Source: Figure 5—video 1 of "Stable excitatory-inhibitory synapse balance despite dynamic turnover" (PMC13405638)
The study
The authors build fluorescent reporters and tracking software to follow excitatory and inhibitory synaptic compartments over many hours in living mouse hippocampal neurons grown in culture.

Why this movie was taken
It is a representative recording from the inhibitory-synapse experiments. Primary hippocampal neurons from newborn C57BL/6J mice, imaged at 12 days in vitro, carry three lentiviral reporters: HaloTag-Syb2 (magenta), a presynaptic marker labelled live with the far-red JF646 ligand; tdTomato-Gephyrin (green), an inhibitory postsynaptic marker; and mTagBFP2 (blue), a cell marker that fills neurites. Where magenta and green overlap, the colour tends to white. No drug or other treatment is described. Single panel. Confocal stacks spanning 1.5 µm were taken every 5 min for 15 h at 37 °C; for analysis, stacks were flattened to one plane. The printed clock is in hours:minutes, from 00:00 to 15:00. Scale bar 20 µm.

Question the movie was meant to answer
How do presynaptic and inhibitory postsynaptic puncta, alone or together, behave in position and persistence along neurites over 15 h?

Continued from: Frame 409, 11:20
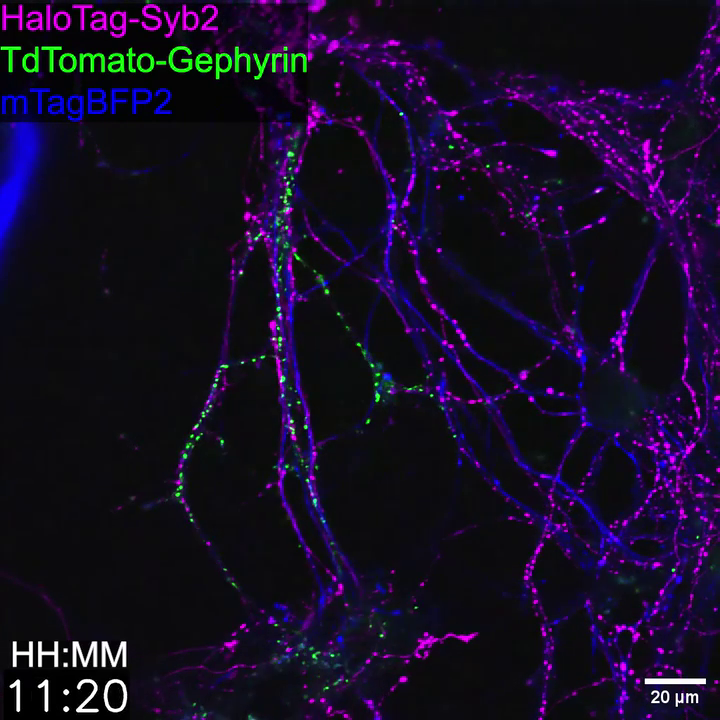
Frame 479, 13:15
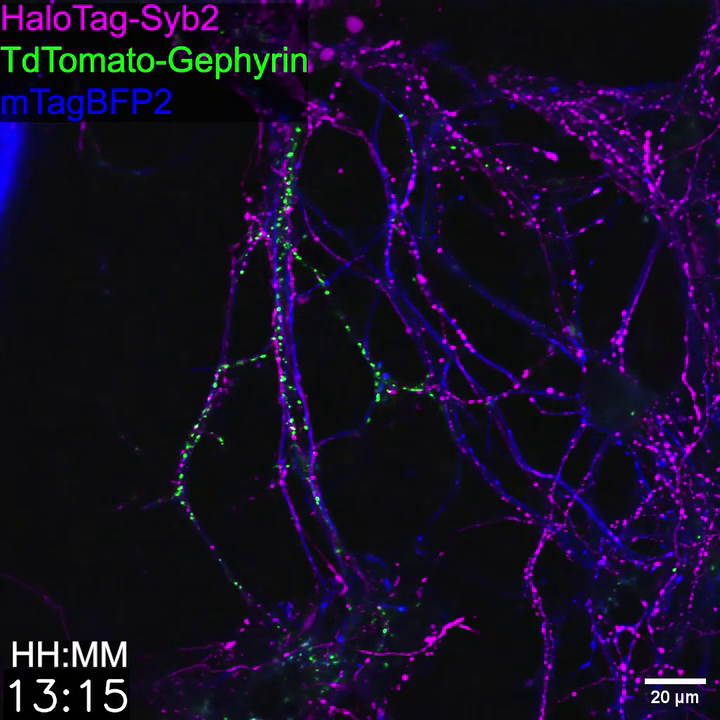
The Syb2-bearing axonal process right of the lower cell body overshoots and pulls back. It reaches about 5 µm further by 12:20, sends a thin end a little beyond that by 12:40, then withdraws to roughly its 11:20 length by 13:15. The brightest Syb2 moves from the shaft toward the tip, which swings several micrometres sideways and ends in a small fork. Vesicles are probably being carried into a still-exploring tip. No gephyrin gathers there to suggest an inhibitory contact.

The Syb2 accumulation above the crossbridge junction, in place for about four hours, stretches some 3-4 µm further along the fascicle around 12:40-13:00 and becomes less distinct by 13:15, so that pool is probably dispersing. Gephyrin keeps its layout along the neighbouring fascicle, crossbridge and looping branch.

At the top of the network, the rounded Syb2-filled body swells from about 4 to 6 µm across. This could be a blebbing axon, although defocus could exaggerate it.

The lone gephyrin punctum at the left recovers briefly at 11:40, then fades along with its Syb2 neighbours. That shared loss favours a focus change over scaffold shrinkage. The broad structure at the left edge withdraws about 5 µm more, mostly between 11:55 and 12:35, then slows.

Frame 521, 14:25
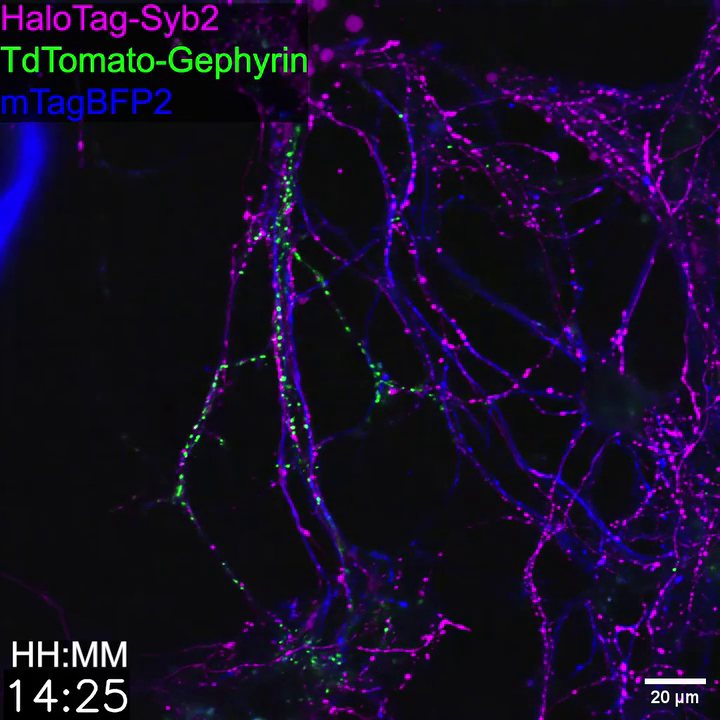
The Syb2-bearing axonal process right of the lower cell body holds its length over this interval, although Syb2 near its tip thins. Its shaft now looks more stable than the vesicle pool inside it, and there is still no gephyrin at the tip.

At the left, Syb2 in a thin, probably axonal, process reaches roughly 5 µm further and ends with a bright spot behind its tip by 14:25. This could be vesicles moving along the axon, or the axon growing, shifting or coming into focus. Beside it, the broad structure at the left edge reverses its long withdrawal and swings about 7-8 µm toward the network, making most of the shift in the ten minutes after 14:15. Its margins curve as before, so it again moves as a whole, whatever it is.

Neurites at the fascicle base shift a few micrometres, yet gephyrin keeps its layout along the fascicle, crossbridge and looping branch. The lone gephyrin punctum and its Syb2 neighbours stay faint together, leaving focus change likeliest.

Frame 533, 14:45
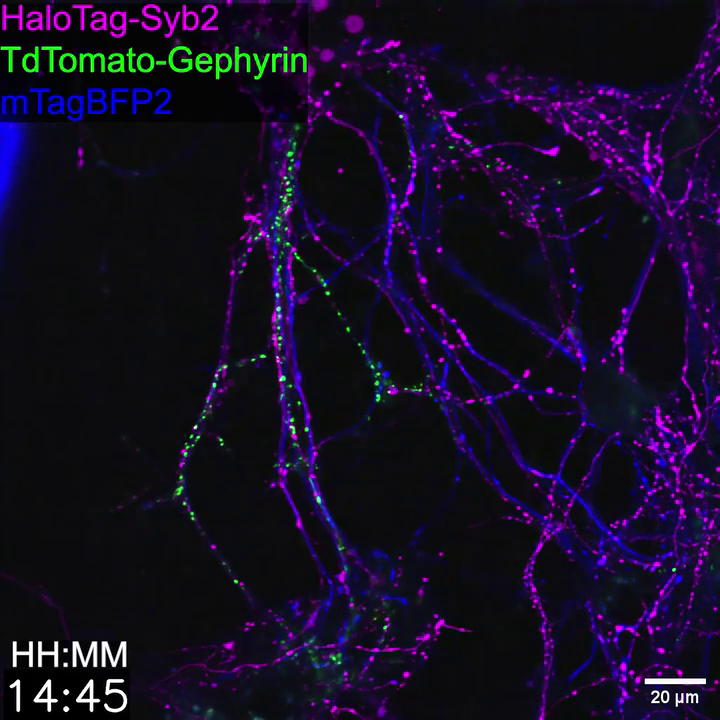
In the thin Syb2-bearing process at the left, the end probes about 3 µm further by 14:40 and settles back almost to its 14:25 position by 14:45. Its Syb2 dims around 14:30, then returns as two spots that finish closer together. Vesicle clusters are probably shifting within an exploring axon tip, although small focus shifts could explain the dimming. The earlier reach is kept, but 20 minutes is too short to call it lasting growth.

The broad structure at the left edge gives back all of its recent swing, withdrawing about 8 µm from the network: most of it is over by 14:30, it drifts slightly back by 14:40, then drops away by 14:45. Nearby puncta keep their positions, so this object again moves alone, for a reason the movie does not show.

Right of the lower cell body, the Syb2-bearing process holds its length. Gephyrin keeps its layout along the fascicle, crossbridge and looping branch, still beside Syb2, while strands at the fascicle's base shift a few micrometres.

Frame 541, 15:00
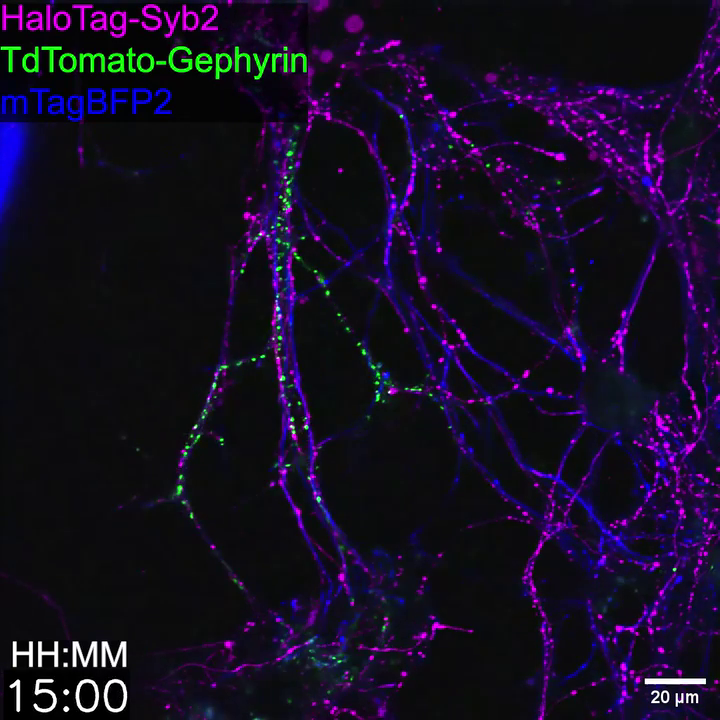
Presynaptic material keeps moving to the end of the recording, while the inhibitory scaffold again holds its regional layout. In the upper-right network, a Syb2-rich, club-ended process keeps its shape until 14:50; by 14:55 its tip swings and reaches about 3-4 µm further, and by 15:00 it has drawn back slightly and narrowed from a broad wedge to a compact knob. This is probably an exploring axon tip repacking its vesicles; no gephyrin gathers there.

Gephyrin still lines the fascicle, looping branch and crossbridge beside Syb2. The Syb2-bearing process right of the lower cell body also keeps its length, and the broad structure at the left edge barely shifts.

Over 15 hours, then, gephyrin's regional arrangement outlasts much local axonal remodelling, but it is not unchanged: the fascicle ends with roughly a quarter fewer resolvable clusters than at the start, while puncta over the lower cell body have become more numerous. Dimming, focus and merging all contribute to the thinning. Whether paired puncta outlive unpaired ones needs tracking, because individual puncta can turn over within this pattern.

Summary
These hippocampal neurons combine a regionally stable inhibitory postsynaptic scaffold with axons that keep remodelling. Syb2 marks vesicle clusters; gephyrin, from other work, anchors inhibitory receptors beneath the dendritic membrane. From 00:00 to 15:00, gephyrin lines the same main fascicle, looping branch and crossbridge, with Syb2 overlapping parts of it. The array follows its neurites: the lower cell body and fascicle base shift together by roughly 10-15 µm, still carrying gephyrin. It also thins, with about a quarter fewer resolvable clusters on the fascicle by 15:00, and two gephyrin puncta at the left converge and become one by 04:30.

Along the fascicle, probable axon tips creep past this scaffold. One Syb2 accumulation moves 25-30 µm toward the lower cell body, mostly between 04:05 and 04:25, behind an mTagBFP2-filled strand. Another climbs about 25 µm the opposite way between 01:30 and 09:25, roughly 3 µm per hour with pauses and a brief retreat. It passes the crossbridge, stalls above it for hours and disperses by 13:15. A Syb2-bearing process beside the lower cell body reaches and withdraws repeatedly, peaks around 12:20-12:40, then holds a shorter length. No gephyrin visibly gathers at any of these tips. A broad structure at the left edge sways as a rigid whole; it may not be a cell.

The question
The movie answers this partly. Gephyrin-rich stretches, many overlapping Syb2, keep their regional arrangement at 00:00, 02:50, 07:30, 11:20 and 15:00. Position is retained similarly for the two markers: about 45% of the clusters of each present at the start have one within 1 µm at the end, against 11-14% expected by chance. The mobile Syb2 is concentrated at axon tips, so unpaired does not mean mobile, and paired does not mean fixed, since the merging pair carried Syb2.

Relative persistence is unresolved. Bright gephyrin clusters outlast dim ones with or without Syb2 beside them. Dim Syb2 puncta near gephyrin appear to last longer than dim ones away from it, but crowding on the gephyrin-bearing neurites could produce part of this. Focus changes mimic loss, unlabelled partners could make a synapse look unpaired, and overlap in a flattened stack does not prove contact. Tracked lifetimes across many neurons are needed.

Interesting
1. Gephyrin puncta over the lower cell body roughly double between 06:00 and 09:00 and stay numerous, as clusters on the fascicle become fewer. This could mean new perisomatic scaffolds, or the moving cell surface coming into focus. Confidence is high in the appearance, low in assembly. Deeper stacks with live GABA-A receptor and VGAT labelling would test it.

2. The two gephyrin puncta at the left approach from about 5 µm apart at 00:00 to a single brighter spot by 04:30, with Syb2 alongside. Inhibitory synapses may merge by sliding together; merging of inhibitory boutons is known in other hippocampal cultures (PMC13225912). Confidence is moderate, since the neurite is faint and near the edge of focus. Receptor labelling and finer sampling would test it.

3. Large, rounded Syb2-bearing bodies appear near the top of the network from about 11:20, and one grows from about 4 to 6 µm across by 13:15. They might be axonal swellings, early degeneration or uptake by another cell; defocus could enlarge them. Confidence in any cause is low. Viability and lysosome dyes, plus lower-light controls, would help.

